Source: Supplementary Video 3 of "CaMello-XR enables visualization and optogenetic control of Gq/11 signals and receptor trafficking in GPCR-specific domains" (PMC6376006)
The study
The authors build light-activated Gq/11-coupled receptors that also carry a calcium sensor, with or without the C-terminus of the serotonin receptor 5-HT2A as a targeting signal, and compare calcium signals in cell lines, cultured neurons and mice.

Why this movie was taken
It shows the untargeted version, CaMello (mouse melanopsin with mCherry inserted in the third intracellular loop and GCaMP6m at the C-terminus), in an organotypic slice culture of rat visual cortex transfected by gene gun. Single panel, labelled CaMello. Green is GCaMP6m, brighter when calcium rises; mCherry is not shown. The 476 + 495 nm laser light both activates the receptor and excites the sensor, so stimulation and imaging run together. TTX and CNQX are present to block network activity. Confocal time-lapse, stated as 90 s at about 0.5 s per frame; no clock or scale bar is visible in the first and last frames.

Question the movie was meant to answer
Does calcium change in a CaMello-expressing neuron under activating light, and if so where in the cell and with what time course?

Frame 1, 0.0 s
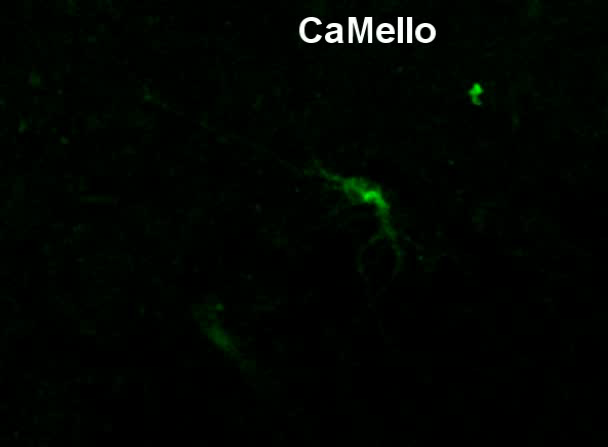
A neuron in a slice of rat visual cortex is carrying CaMello, a light receptor and calcium sensor in one protein. Light absorbed by its melanopsin part should activate Gq/11, which switches on phospholipase C; the IP3 this makes opens calcium channels on the endoplasmic reticulum. GCaMP6m, fused to the receptor's tail, then brightens as calcium rises next to wherever the receptor sits. TTX blocks sodium spikes and CNQX blocks AMPA/kainate transmission, so a rise would more likely come from the cell's own Gq pathway than from network firing. The test is whether calcium rises, and whether it does so in the soma, the dendrites or both.

The neuron appears close to rest, although the imaging light is already activating the receptor, so this is not a true dark baseline. GCaMP6m is strongest in one patch of the soma and weak in the processes leaving opposite ends, one of which forks into two thin branches. The patch probably reflects receptor concentrated in the secretory pathway, but locally higher calcium would look the same in one frame. A second, dimmer structure nearby is probably another expressing cell, partly out of focus. The isolated compact spot has no processes and may be debris.

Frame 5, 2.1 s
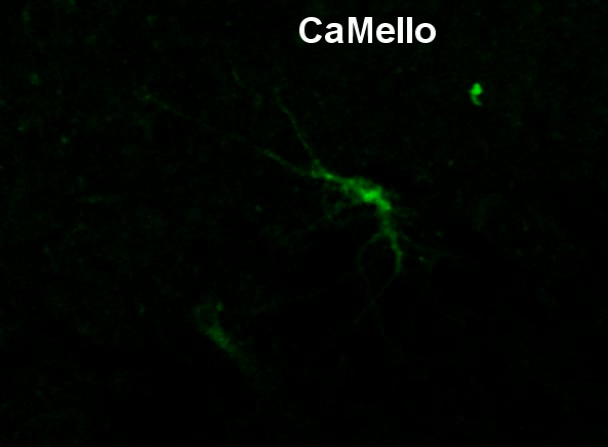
The neuron's calcium begins to rise after about 2 s of light, and it begins in the dendrites. GCaMP6m is flat until 1.6 s, then within one frame it about doubles in dendrites at both ends of the cell: two long branches beyond the proximal stem at one end, and mainly one arm of the fork at the other. The soma patch and the stem do not change yet, so their starting brightness is more likely concentrated receptor than a calcium hotspot.

A lag of this length suits a cascade that must build up IP3 before stores release calcium. Near-simultaneous onset at both ends, with the soma between them still silent, suggests receptors acting in parallel along the membrane, or a depolarization opening voltage-gated calcium channels, which TTX does not block, in thin branches that show it first. The unequal fork arms probably reflect local differences in receptor or stores. The dimmer neighbour is unchanged, arguing against a general brightness shift.

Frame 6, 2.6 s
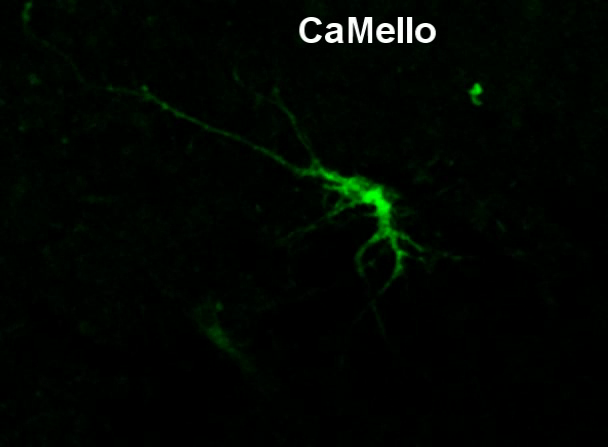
Calcium is now rising through almost the whole neuron, soma included. Within half a second GCaMP6m brightens steeply in the cell body, which was still flat at 2.1 s, in side dendrites that were barely detectable, and along the long process, now traceable to the edge of the field. That process did not grow: receptor already there became visible as calcium rose. The weaker fork arm is catching up, so its earlier dimness was at least partly a delay, not simply less receptor or fewer stores.

Such an abrupt, cell-wide rise could come from a depolarization opening voltage-gated calcium channels, perhaps after Gq signalling opens cation channels or closes potassium channels. Store release started in parallel by receptors along the membrane, amplified by calcium acting on IP3 receptors, remains possible. A slow wave spreading from one site fits less well. The shorter branch beside the long process, one of the first to respond, gains less in this step, so branches rise on slightly different schedules. The neighbour still does not respond, and the unchanged compact spot is probably debris.

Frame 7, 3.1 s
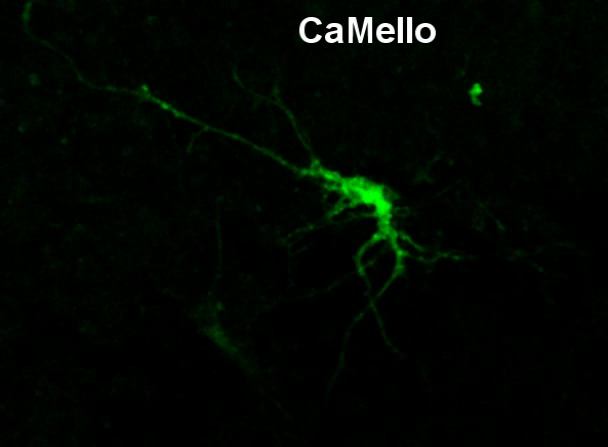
The neuron's calcium rise now extends into its finest branches. GCaMP6m reveals the outer lengths of both fork arms, a side twig on the long process and thin dendrites on both sides of the soma. The shorter branch beside the long process, among the first to respond, has already nearly levelled off. The twigs may respond later, or they may simply hold so little receptor that they cross detection last. The soma also gains, but its core looks near display saturation, so its peak cannot be judged. The continued climb over about a second fits sustained calcium entry or release, though GCaMP6m's own slow rise contributes.

The dim neighbour, silent until now, shows a thin process leaving its body while the body hardly changes. This probably marks a second CaMello cell starting to respond about a second later. Its delay could reflect lower expression and slower IP3 build-up; with TTX and CNQX present, spike-driven AMPA/kainate transmission is an unlikely cause.

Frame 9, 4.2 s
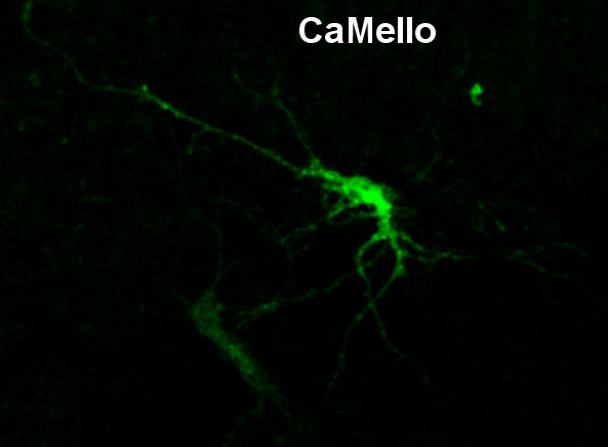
The second neuron's calcium now clearly rises, about two seconds after the first neuron's, confirming it as another CaMello cell. GCaMP6m brightens at its thin-process end by 3.6 s, then along the soma and thick process to a faint distant fork by 4.2 s. This order suggests a rise progressing along the cell, perhaps regenerative IP3-driven store release, though uneven receptor density could mimic it. Its thin processes now resolve, so its earlier dimness owed more to low signal than to poor focus.

The first neuron has nearly levelled off in the soma and main dendrites, while its outer branches still gain. One dendrite bridges the gap between the cells: its part near the first cell's fork brightens by 3.1 s and its thicker part near the second cell by 3.6 s, before most of the second soma. Its owner cannot be settled yet, since it is thickest beside the second cell but brightens first beside the first. Calcium was probably generated within the branch rather than diffusing from either soma. The two cells may be coupled, but the second cell's separate thin process responded as early as this dendrite, so separate light activation is simpler.

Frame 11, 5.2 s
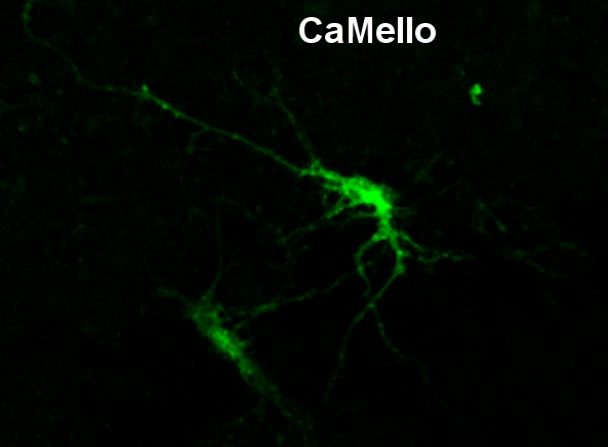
The two neurons are now at different stages: the second cell's calcium climbs steeply and reaches its peak, while the first has passed its rise and begins to ease in some thin branches. In the second cell, GCaMP6m gains most in the middle of the cell body and the start of its thick process, nearly fourfold above its start, while another thin process at its opposite end becomes visible by 4.7 s. Both ends of this cell had risen before its middle. This weakens the earlier idea of a single rise travelling along the cell; local differences in receptor, stores or clearance fit better.

In the first neuron, the long process, the short branch beside it and the far side dendrites fade slightly, while the outer fork arms and small twigs hold and the soma, still near display saturation, looks steady. Thin dendrites may clear calcium faster because their pumps serve little volume, though bleaching could contribute. The dendrite bridging the two cells holds or gains a little near the second cell and eases toward the first, so it follows neither cell cleanly.

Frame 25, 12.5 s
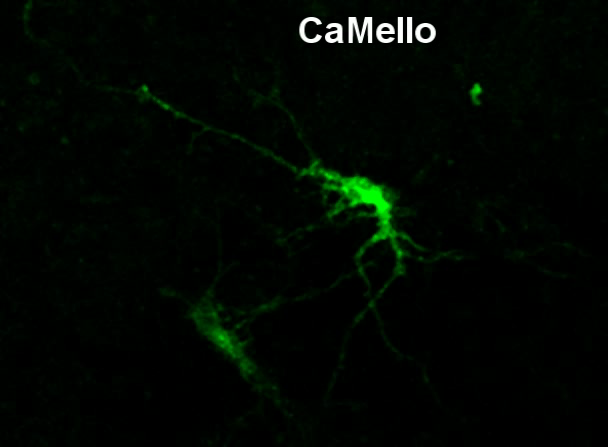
Calcium now eases only slowly in both neurons although the light stays on, so the response is long-lived. In the second cell, GCaMP6m peaks at about 5 s, loses roughly a fifth by 8 s and then almost holds, a plateau rather than a steady fall. In the first, the long process, the short branch beside it and the finest side twigs fade by about a fifth, while the stem holds and the soma core is still too near saturation to judge.

GCaMP6m usually releases calcium within about a second, so a plateau over several seconds suggests that continuing entry or release nearly offsets pumping. The drive may be weakening through partly emptied stores or desensitizing receptor. Bleaching may add to the fading; the compact spot, nearly steady over this stretch, argues against a general loss of signal or focus, but not against GCaMP6m bleaching.

The dendrite bridging the two cells fades along its thin middle while its thicker part beside the second cell holds better. That taper makes the second cell its more likely owner.

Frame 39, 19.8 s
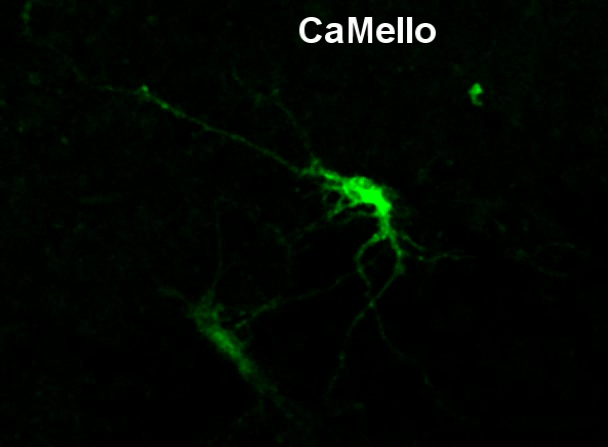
The first neuron's calcium keeps draining slowly under continuous light, while the second holds its plateau until about 18 s and has only just begun to fall. In the first cell, GCaMP6m loses about 30-40% of its rise in the thin side dendrites, twigs and short branch, somewhat less in the outer fork arms and long process, and least in the stem; the soma core remains too near saturation to judge. The second cell's body has lost about a fifth since 12.5 s, nearly all of it at the end.

The absence of repeated peaks so far argues against fast calcium oscillations, which Gq receptors produce in some other cells. A slow tail is more likely: pumps return calcium to the stores and out of the cell while weakening receptor signalling still supports some release or entry. Receptor desensitization, PIP2 depletion and store depletion could each weaken that drive; bleaching could mimic part of the decline, as no calcium-independent signal is shown.

The bridging dendrite still tapers away from the second cell's body, so it probably belongs to that cell rather than the first.

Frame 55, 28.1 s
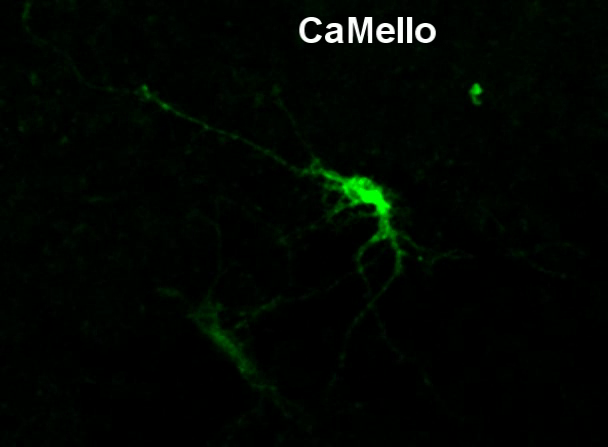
Calcium now leaves the second neuron at its fastest so far, ending the plateau it held until about 18 s. GCaMP6m in its body and the start of its thick process falls from about 1.8 to 0.8 times above its starting level, passing half of the peak at about 24 s, although the light never changed. The first cell drains more slowly and keeps more than half of its dendritic rise; its stem loses least.

A held level followed by a sigmoid fall is more than simple bleaching, which would be fastest at the start and would affect both cells. The second cell's Gq-driven release or entry has probably dropped below what its pumps remove, through receptor desensitization, store depletion or PIP2 depletion. The lag between light and this fall suggests something being used up or switched off over about 20 s.

The second cell's thin process at the opposite end fades much less than its soma, so the drive or the clearance differs between compartments. Neither cell shows a new peak.

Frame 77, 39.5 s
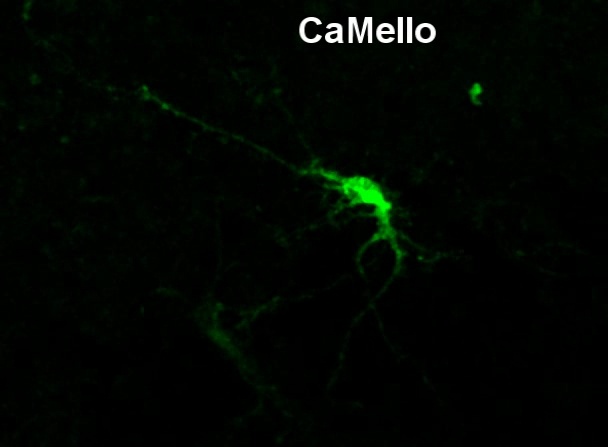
The second neuron's soma returns almost to its starting calcium level, by about 36 s and with the light still on. GCaMP6m in its body falls from 0.8 to less than 0.1 times above the start and then levels off, without a second peak. Its thin processes and the bridging dendrite stay two to three times brighter than before the response, the dendrite losing least near its base.

This inverts the usual expectation that thin dendrites, with much membrane for little volume, clear calcium first. Release or entry probably continues in the processes after it has ended in the soma, though a small depth change could contribute. Because the soma settles at its starting brightness and not below it, bleaching there must be modest.

The first cell behaves differently: after a further small loss in its outer twigs, its stem and the near parts of its fork arms hold almost steady, well above their starting level. The cells therefore differ in how long they sustain Gq-driven release or entry, perhaps because the brighter first cell carries more receptor.

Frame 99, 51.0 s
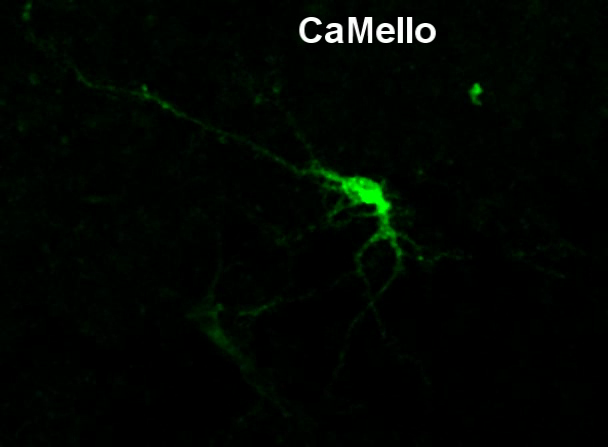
Both neurons hold nearly constant calcium through this interval, at different levels. The second cell's soma stays at about its starting level in GCaMP6m, while the first cell's stem and dendrites stay about two and a half to three times brighter than before the response. The second cell's thick process brightens slightly and briefly near 44 s, and the process at its opposite end fades. Pumping and a weakened Gq-driven release or entry probably balance in the first cell, whereas the second soma appears to be at rest although its receptor is still lit.

The first cell's long process becomes continuous toward the edge of the field late in this interval, without an advancing front or matching gain near the soma. A slight focus shift probably brought that stretch into the imaging plane, although a small local calcium rise cannot be excluded.

The first soma's patch surrounds a dimmer area, probably the nucleus, which this membrane receptor should not enter. That supports receptor held in perinuclear ER or Golgi rather than a calcium hotspot.

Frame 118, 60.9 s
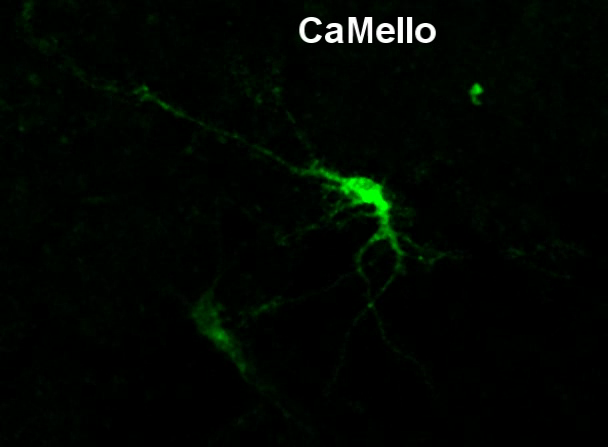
The second neuron starts a new calcium rise, about 20 s after its soma returned to its starting level and without any change in the light. GCaMP6m creeps up from about 55 s in the rounded end of the soma where the thin processes leave, then spreads along the body. By 60.9 s it climbs steeply where the body narrows, and the soma as a whole is about twice its starting brightness. The thick process beyond has hardly changed, and the dendrite toward the first cell does not join in.

A slow start at one end followed by a steepening, advancing front suggests regenerative store release: a little calcium and IP3 sensitize neighbouring IP3 receptors until release feeds itself. Stores refilled during the quiet period would make this possible. In other neurons, PIP2 recovers and can even oscillate while Gq receptors stay active (PMC6113233), so a second release under constant drive is plausible.

A focus shift would not move along one cell in order. The first cell's fork arms, stem and the compact spot hold steady and nothing moves sideways. The far stretch of the first cell's long process does blur, so local depth changes occur elsewhere.

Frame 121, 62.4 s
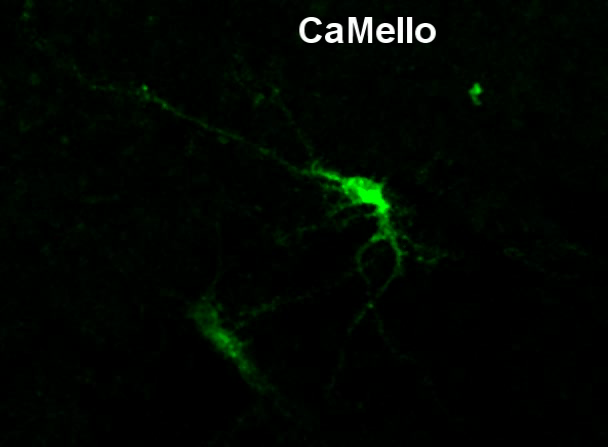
The second neuron's new calcium rise sweeps into its thick process and peaks at about 61.9 s. Within one frame after 60.9 s, GCaMP6m roughly doubles along the start of the thick process, which had lagged behind the soma. The body reaches about 2.1 times above its starting level, nearly three-quarters of its first peak, and the pattern of bright and dim parts along it matches that first peak closely. By 62.4 s the signal has just begun to fall. The distant fork, the thin process at the opposite end and the dendrite toward the first cell gain little or nothing.

This is probably a calcium wave from refilled stores, carried by IP3 receptors and confined to the soma and its thickest process. Gq-coupled receptors, including 5-HT2 receptors, are reported to evoke calcium waves in hippocampal pyramidal cells (cited in PMC6113233). With TTX present, a sodium spike is an unlikely trigger, and a depolarization opening calcium channels should have reached the thin dendrites too.

The first cell shows no matching rise: its stem, fork arms and side dendrites only flicker. The second cell's event is therefore its own, not a change in light or focus across the field.

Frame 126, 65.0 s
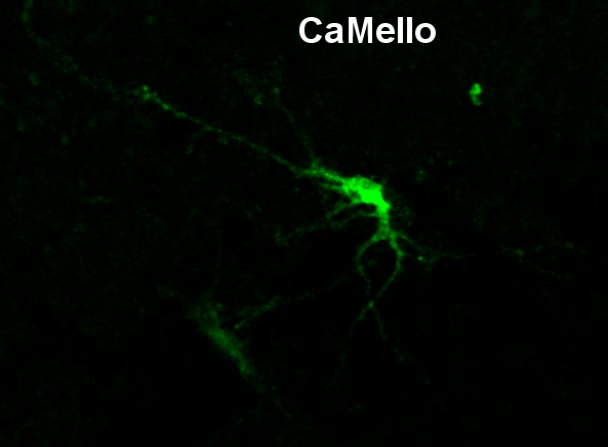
The second neuron now clears the calcium of its second transient. GCaMP6m in its body falls from about 2 to 0.8 times above its starting level within 2.6 s, and the thick process fades with it. The transient is only about 3.6 s wide at half height, whereas this cell's first response held a plateau for more than ten seconds. A brief release that quickly shuts itself off, with pumps returning calcium to the stores and out of the cell, would explain this better than renewed sustained Gq drive. IP3 receptors close again at high calcium in other cells, and partly refilled stores would run out sooner.

The dendrite toward the first cell stays at its earlier level, so the event never involved it. The first cell shows no matching rise or fall in its stem, fork arms or side dendrites; brief changes beyond the arms' crossing are no more than flicker.

The first cell's fine branches, barely detectable at the start, remain visible at well over twice their starting brightness. Calcium in them is probably still above its starting level, though focus could contribute.

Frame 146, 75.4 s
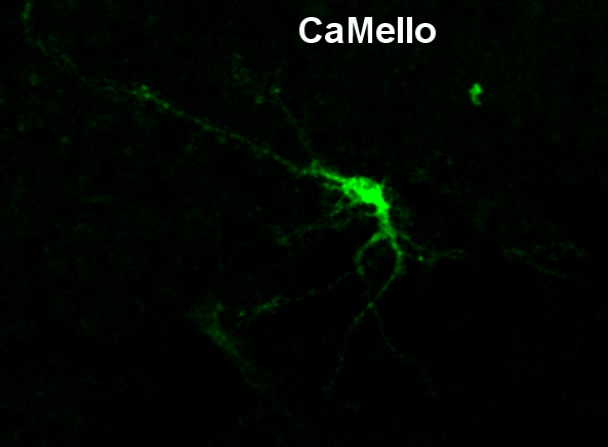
The second neuron's soma completes its recovery from the second transient, reaching its starting level between 70 and 75 s, while calcium appears to rise locally in the dendrite pointing toward the first cell. GCaMP6m in that dendrite's thick base gains about a third to a peak near 70 s and then eases, with the soma falling throughout. This could be a small local store release following the somatic wave, though a slight depth change in that branch is possible because its outer part gains little.

The first cell looks close to a steady state after more than 70 s of light. Its soma and stem barely change and its thin side dendrites drift up slightly, all still two to three times brighter than before the response. Pumping probably balances a remaining Gq-driven release or entry; a small focus change could add to the drift.

By 75.4 s the second cell's dendrite can be followed almost to one of the first cell's fork arms. That approach could be a contact or merely a crossing at another depth; coupling remains unproven, and the second cell's transient drew no response from the first.

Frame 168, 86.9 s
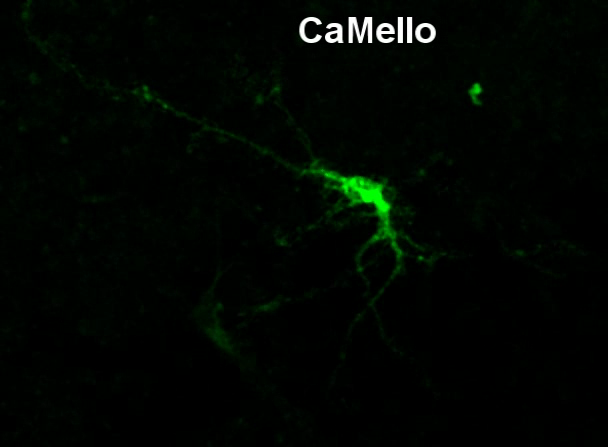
Neither neuron starts another calcium transient between 75 and 87 s, and the two remain at different levels. The first cell's soma, stem and near dendrites stay nearly constant, with dendritic GCaMP6m about two and a half to three times its brightness before the response, although the soma core is too close to saturation to reveal small changes. Since bleaching would only lower that signal, a raised calcium plateau is likely: pumping probably balances a remaining Gq-driven release or entry, with depth as the main caveat.

The second cell's soma sits at or slightly below its starting brightness, so it appears to be at rest although its receptor stays lit. Its dendrite toward the first cell loses the local gain it showed near 70 s, and the far part of its thick process is almost lost, while a thin process at its opposite end reappears. Changes this small and opposed may come from depth rather than signalling.

So far, constant light has produced one prolonged response in the first cell, and in the second a long response followed by a brief second wave near 62 s. Two events are too few to call an oscillation.

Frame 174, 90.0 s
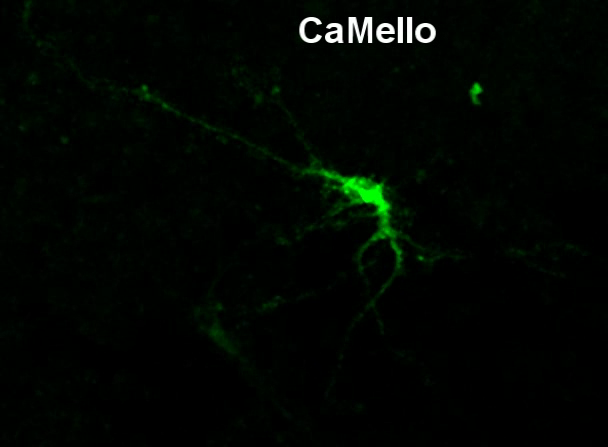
Neither neuron's calcium visibly changes over these last three seconds, so the first cell's near-steady level lasts to the end of the recording at 90 s. GCaMP6m holds in its stem and near dendrites, at about three times its brightness before the response. The thinnest side branches and outer fork arms vary from frame to frame, by no more than the flicker seen earlier. The second cell's body stays at about its starting level; its thick process becomes a little easier to follow while its dendrite toward the first cell becomes patchy, opposite changes that suggest depth rather than signalling.

The first cell's pumps probably still balance a weakened Gq-driven release or entry, while the second cell's soma appears to have returned to rest with its receptor still lit. The flat first 1.6 s serve as a baseline for this comparison, but a light-off period and the mCherry signal as a calcium-independent reference would make it firmer. A control lacking active receptor would also be needed to show that melanopsin caused the early rise.

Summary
CaMello couples light to calcium: its melanopsin part should activate Gq/11 and phospholipase C, IP3 should release stored calcium, and GCaMP6m on the receptor's tail reports the result. In the first neuron, GCaMP6m was flat until 1.6 s. At 2.1 s it rose in dendrites at both ends while the soma was unchanged, by 2.6 s in the soma and nearly all processes, and by 3.1 s in fine twigs. Its dendrites drained to roughly half of their peak rise by about 40 s and then held, still two and a half to three times brighter at 90 s than before the response. A second neuron began at about 3.1 s, peaked near 5 s at almost four times its starting brightness, held a plateau until about 18 s, and its soma was back near its starting level by 36 s. Then, under unchanged light, it fired a second transient: calcium crept up in the soma from about 55 s, swept into the thick process, peaked at 61.9 s at nearly three-quarters of the first peak, and was gone by 70–75 s. The first cell did not join in. Small opposite changes in thin branches probably include depth shifts.

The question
Yes, calcium very probably rises under activating light: compare 0.0–1.6 s with 2.1–4.7 s, when two neurons brighten strongly while the compact spot does not. The rise reaches soma, main dendrites and fine branches, first visible in dendrites, although the first soma's core is near display saturation and its peak is hidden. It starts after about 2–3 s and is nearly complete by 4–5 s. Its later course differs between cells: a partial decay to a lasting raised level in the first, and in the second a plateau, a return to the starting level and a brief second wave at 55–70 s. TTX and CNQX make spike-driven network activity unlikely, but without a receptor-inactive control, the movie alone does not prove that melanopsin caused either the first rises or the late wave.

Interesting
First, calcium rose at both ends of one neuron within a single frame after a lag, before its soma. This could mean parallel IP3 signalling or a depolarization opening voltage-gated channels. I am confident of the timing, not the cause. Faster imaging with Gq, IP3-receptor or calcium-channel blockers, plus voltage recording, would separate them.

Second, one neuron produced a second wave under constant light, starting slowly at one end of its soma and sparing its thin dendrites. I am confident that it is a calcium event, because it advances along the cell, reproduces the first peak's pattern and leaves the other cell unchanged. Regenerative release from refilled stores is my moderate-confidence explanation; in hippocampal neurons PIP2 can recover and oscillate while Gq receptors stay active (PMC6113233). Longer recordings with store depletion or IP3-receptor block would test it, and would show whether such waves repeat.

Third, the first neuron stayed raised while the second soma returned to its start, and the second had also responded about a second later. Lower receptor expression in the second cell could explain both. Melanopsin sustains signalling in its native retinal cells but desensitizes under long light when expressed in other ganglion cells (PMC6396282), so cell-specific desensitization is another possibility. My confidence in either cause is low. Plotting mCherry level against delay and late level across many cells, with z-stacks and a light-off period, would separate them.

